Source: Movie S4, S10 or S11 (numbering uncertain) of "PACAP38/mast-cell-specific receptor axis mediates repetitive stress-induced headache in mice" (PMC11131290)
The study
The authors use repeated restraint stress, or injection of the neuropeptide PACAP38 into the dura, in male mice with or without the mast-cell receptor MrgprB2, and test headache-like behaviour and trigeminal ganglion (TG) neuron activity.

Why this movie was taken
It belongs to a set of recordings of the exposed, intact TG in live anaesthetised mice. Almost all primary sensory neurons express GCaMP3 (green, brighter when calcium rises). S4 would be spontaneous activity in a wild-type, vehicle-injected mouse; S10 or S11 would be capsaicin applied to facial skin of a wild-type control or stressed mouse. In stimulus recordings the stimulus follows four baseline imaging cycles. Single view, 5x objective, 15 frames; the paper gives about 4.5 to 8.79 s per scan frame, but the interval between movie frames is not stated. No clock or scale bar is visible in the supplied first and last frames.

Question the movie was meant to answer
Do any TG neurons change in calcium signal during the recording, and if so which, when and how many?

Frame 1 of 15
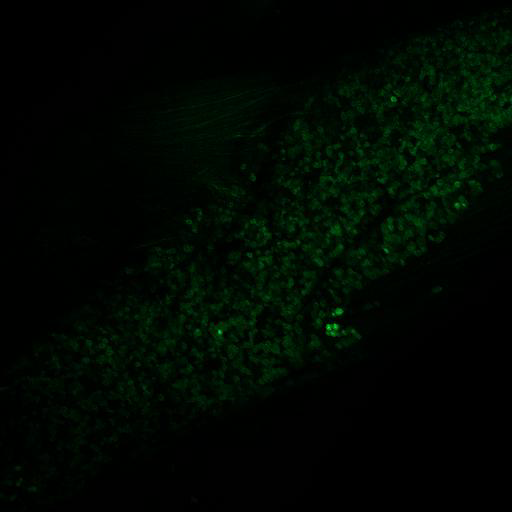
The trigeminal ganglion houses the cell bodies of the sensory neurons that serve the face and the dura. Each neuron is pseudounipolar: one branch reaches skin or meninges, the other enters the brainstem, and spikes can pass between them without synaptic relay in the ganglion. When spikes invade a soma, voltage-gated channels admit calcium, and GCaMP3 brightens for seconds. The experiment asks which neurons do this, either spontaneously or, if this is a capsaicin recording, when TRPV1-bearing nociceptors in facial skin are activated; which movie this is cannot be told from one frame.

At the start most of the ganglion looks quiet. Hundreds of somata, packed in a broad band, show a low, fairly even GCaMP3 signal, as expected at resting calcium. Some appear as rings, probably because GCaMP3 is largely excluded from the nucleus. Faint parallel axon bundles fan out beside the band, with no bright fibre standing out among them. A few neurons are much brighter, chiefly a tight cluster at one margin of the ganglion, plus scattered single cells. They may be firing, but strong expression, or chronically high calcium in cells injured by the exposure surgery, would look the same. Only later changes against this baseline can separate these.

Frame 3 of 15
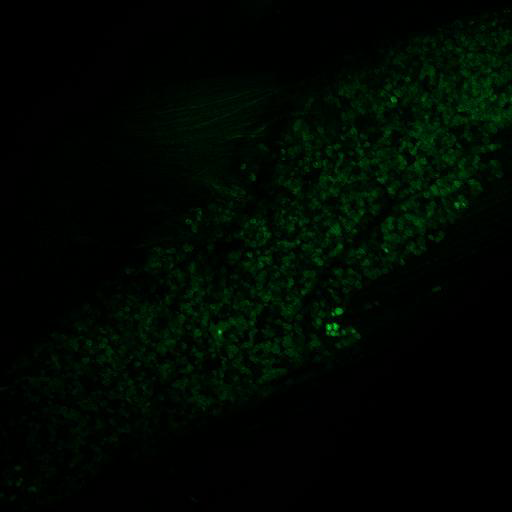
The ganglion stays at rest over these three frames: no soma clearly brightens, and no axon bundle lights up. The tight cluster at the margin and the bright single cell farther along the band hold nearly the same GCaMP3 signal throughout. In sensory neurons generally, the calcium rise from a short burst of spikes fades within seconds, so a steady signal argues against isolated bursts in these cells, provided the frames are several seconds apart. It fits stable strong expression or sustained high calcium better, though tonic firing could also keep the signal up.

A few ring-shaped somata near the upper edge look slightly dimmer or less sharp, but their neighbours soften too, so a small focus shift from breathing or pulse is likelier than falling calcium. If this is a capsaicin recording and each frame is one imaging cycle, the quiet would be the baseline before the stimulus; in a vehicle-treated wild type, it would simply reflect sparse spontaneous firing.

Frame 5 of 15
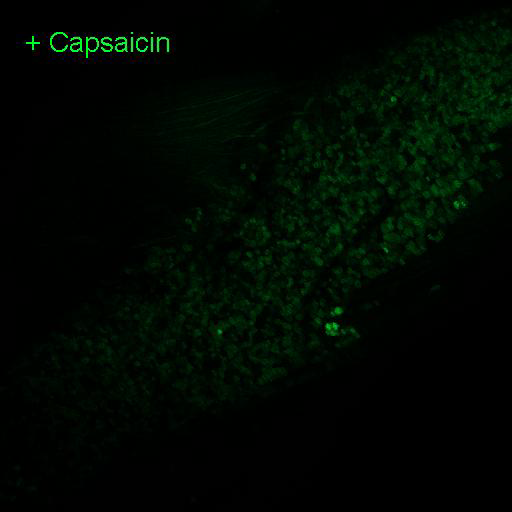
Capsaicin is now marked as applied to the facial skin, but no ganglion neuron has clearly answered yet. The label first appears at frame 5, after four baseline frames, which rules out the spontaneous-activity recording I had left open and suggests that each movie frame is one imaging cycle. Whether the mouse is control or stressed remains unknown.

Instead, the whole ganglion dims in one step between frames 4 and 5, by almost 40% at the dim end of the band and only a few per cent at the bright end. A fall graded smoothly across hundreds of cells, arriving with a slight shift, fits tissue tilting out of the focal plane, perhaps when the face was touched, better than neurons losing calcium together. The bright single cell dims with the tissue around it. It and the marginal cluster were bright before the stimulus, so neither counts as a capsaicin response. One small spot among the brighter neurons about doubles in frame 5, but nearly as large flickers occur at baseline, so it is no clear response, and no axon bundle lights up.

C-fibre spikes would cover the distance from skin to ganglion in well under a second. Any delay therefore probably lies in capsaicin reaching the TRPV1-bearing endings and driving them to fire enough spikes for GCaMP3 to report.

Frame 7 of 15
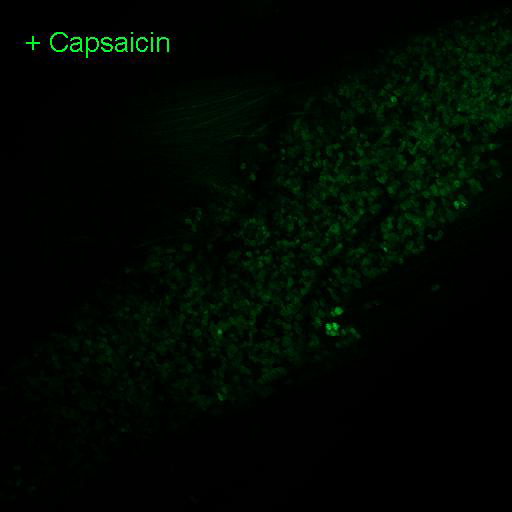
The first likely capsaicin responses appear in frame 7. A soma at the ganglion margin toward its dimmer end, level with its neighbours in frames 5 and 6, rises about threefold, and a smaller spot touching it nearly doubles, so two adjoining neurons probably brighten together. Their calcium has probably risen because TRPV1-bearing endings in the facial skin depolarised and sent spikes back to the cell body, where voltage-gated channels opened. If each frame is one scan of about 4.5 to 8.79 s, they answer roughly 9 to 18 s after the label appeared, in line with the slow skin step proposed earlier.

A second site joins in the same frame: a small spot farther toward the dim end more than doubles. It is faint in absolute terms, because this tissue dimmed at frame 5, but relative to rest its rise exceeds any flicker in the baseline frames, so it is a second candidate responder. The tissue around both sites does not brighten, which argues against a focus shift, but spontaneous bursts remain possible. The marginal cluster and the other bright cells show no matching flare, and most neurons stay at rest, so any recruitment is so far very sparse.

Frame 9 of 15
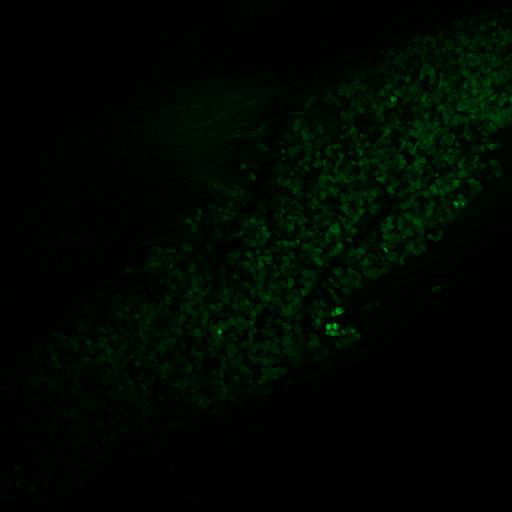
The neurons that probably answered capsaicin are already returning to rest. The brightest soma keeps only about a quarter of its rise in frame 8 and matches its neighbours by frame 9; the spot touching it is already near rest in frame 8. This points to brief firing: once spikes stop invading the soma, pumps and exchangers clear the calcium and GCaMP3 dims within seconds. The different decays favour two cells, each with its own spike train, though a smaller rise would also vanish sooner.

The second site, farther toward the dim end, falls to rest in frame 8 and rises again in frame 9 to about half its first height, so it probably fires a second, weaker burst. Short bursts could mean that the skin endings desensitised, since calcium entering through TRPV1 is known to reduce the channel's response (PMC4738735), or that they stopped firing for another reason. Spontaneous firing still fits too.

No other neuron clearly joins in. The marginal cluster and bright single cells hold the level they took at frame 5, apart from flicker, and the axon bundles show no lasting rise. The capsaicin label ends after frame 8, covering four frames, but that does not show the drug has left the skin, so later responses remain possible.

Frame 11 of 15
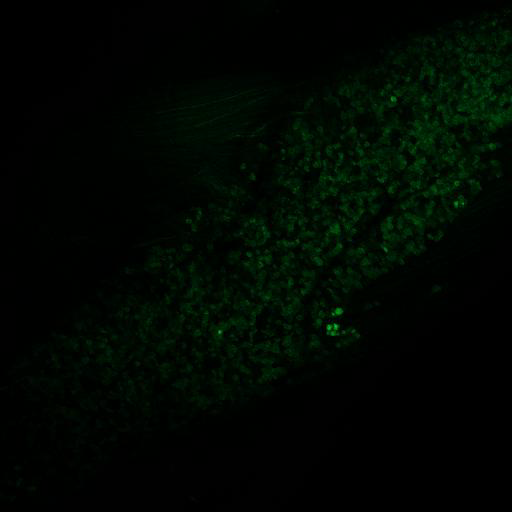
The neuron that flared in frame 7 brightens again in frame 10, to a little over a quarter of its first rise, and is back at rest in frame 11. It has probably fired a second, weaker burst, and the spot touching it does not join, which supports two separate cells. The second site, toward the dim end, is quiet again. A soma at the opposite margin of the band also brightens by about half in frame 10 alone, but flickers of that size occur at baseline, so it is only a weak candidate. The tissue stays equally sharp through frames 10 and 11, so these local rises are not focus. The marginal cluster and the bright single cells keep their level, and no axon bundle lights up.

No broad delayed wave of firing has followed the end of the capsaicin label. A repeat at the same soma makes real spiking likelier than noise, yet does not tie it to capsaicin, because spontaneously active neurons can also burst repeatedly. A smaller second burst would fit endings that are partly desensitised or still weakly driven. Sparse recruitment could mean that few of the neurons in view supply the treated skin, and responders below the focal plane would be missed. Low recruitment might suit an unstressed control, but one recording cannot settle that.

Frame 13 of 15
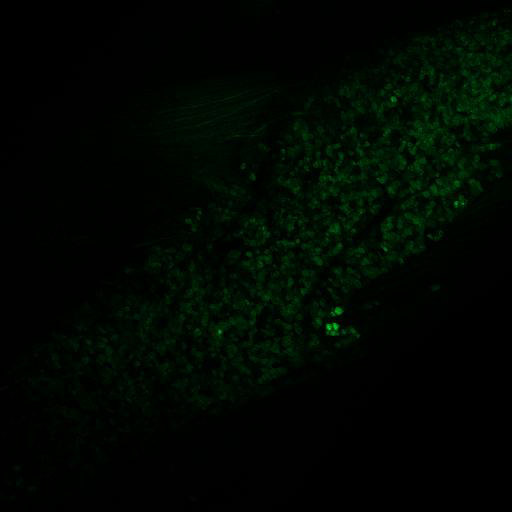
The ganglion is at rest through frames 12 and 13: no soma clearly brightens, the neurons that flared stay level with their neighbours, and no axon bundle lights up. If each frame is one scan, about 36 to 70 s have now passed since the capsaicin label appeared. Spike conduction from the face cannot account for so little answer over so long a time. More likely, few neurons in view have TRPV1-bearing endings in the treated skin, or those endings fired too little for GCaMP3 to report; slow drug penetration is still possible but becoming less convincing.

The marginal cluster and bright single cells have held their level since frame 5, with only flicker. Their one lasting change, the drop at frame 5, came together with the dimming of the tissue around them, so it need not mean that their calcium fell. Holding steady otherwise, with no rise to capsaicin, favours strong expression or chronically raised calcium, perhaps from injury, over bursting, though steady tonic firing is not excluded.

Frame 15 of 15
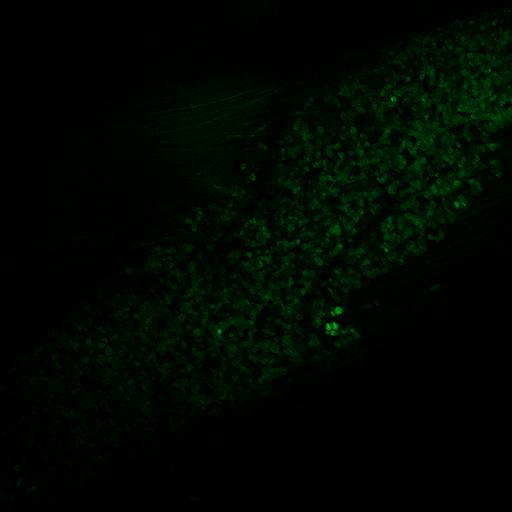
The ganglion ends the recording at rest: no soma or axon bundle clearly brightens in frames 14 and 15, and the neurons that flared stay level with their neighbours. A small bright group at the margin, toward the brighter end of the band, looks slightly dimmer by frame 15, but this is close to its usual flicker, so it is no clear fall in calcium. The marginal cluster stays bright to the end, and the ganglion keeps the dimmer level it took at frame 5, as expected if the tissue settled in a new plane.

Over the ten frames since the capsaicin label appeared, about 45 to 88 s if each frame is one scan, only two sites gave convincing transients: a soma with an adjoining, probably separate, neighbour, and a fainter spot toward the dim end. Both flared in frame 7, and each site showed one weaker repeat. Most neurons in view therefore did not fire enough to raise GCaMP3 visibly. That does not make them insensitive: many probably supply other territories, and GCaMP3 can miss a few isolated spikes. Whether this sparse recruitment reflects an unstressed mouse needs matched recordings and cell-by-cell traces.

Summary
Trigeminal ganglion neurons carry signals from the face and dura to the brainstem. When spikes invade a soma, calcium enters through voltage-gated channels and GCaMP3 brightens. Capsaicin should start this by opening TRPV1 in skin nociceptor endings. Over frames 1–4 the ganglion rested: hundreds of somata held a low signal, while a marginal cluster and a few single cells were already bright. The capsaicin label spanned frames 5–8. At frame 5 the whole ganglion dimmed in one lasting step, almost 40% at the dim end but only a few per cent at the bright end, probably because the tissue tilted out of focus. In frame 7 a soma at the margin toward the dimmer end rose about threefold, a spot touching it nearly doubled, and a fainter spot farther toward the dim end more than doubled. If each frame is one scan, this came about 9–18 s after the label appeared. The main soma was at rest by frame 9 and rose weakly again in frame 10; the fainter spot repeated weakly in frame 9. These probably report brief spike bursts, with calcium then cleared by pumps and exchangers. No clear response followed in frames 11–15, up to about 45–88 s after label onset. The bright cluster persisted throughout.

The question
The movie answers this partly. Yes, a few neurons change their calcium signal: two sites, probably three cells, all toward the dimmer end. All rise in frame 7; the main soma rises again in frame 10 and the faint spot in frame 9. No rise this large relative to rest occurs in baseline frames 1–4. Smaller single-frame flickers, in frames 5 and 10, cannot be told from baseline flicker. The already bright cells do not count, since their signal predates capsaicin. The count is a minimum, because the frame 5 dimming may have hidden responders at that end. The capsaicin label rules out S4, but these transients cannot be tied firmly to capsaicin: in another capsaicin recording of the set, one neuron was strongly active before the label appeared. Nothing here tells control from stressed.

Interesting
First, several adjoining somata in the marginal cluster stay bright from frame 1 to 15. They could express more GCaMP3, hold high calcium after surgical injury, or fire tonically. The persistence is certain; the cause is not. Faster imaging during nerve block with lidocaine, then staining for GCaMP3 and the injury marker ATF3, would separate these.

Second, the frame 7 flare probably involves two touching somata. In mouse pain and itch models, gap-junction coupling between sensory neurons increases, and neighbours can fire together (PMC8909456). Here the pair rises together in frame 7, but only one cell rises in frame 10, so any coupling is not obligatory, and shared skin input would explain the first rise as well. My confidence in coupling is low. Higher magnification, repeated capsaicin and carbenoxolone, a gap-junction blocker, would test it.

Third, some bright neurons are rings with a dark nucleus, whereas a bright cell within the band looks small and filled. Nuclear filling by GCaMP is known in unhealthy neurons (PMC5904127), but focus could mimic it, so confidence is low. Confocal stacks with a nuclear stain and a depolarising challenge would show whether it is healthy.

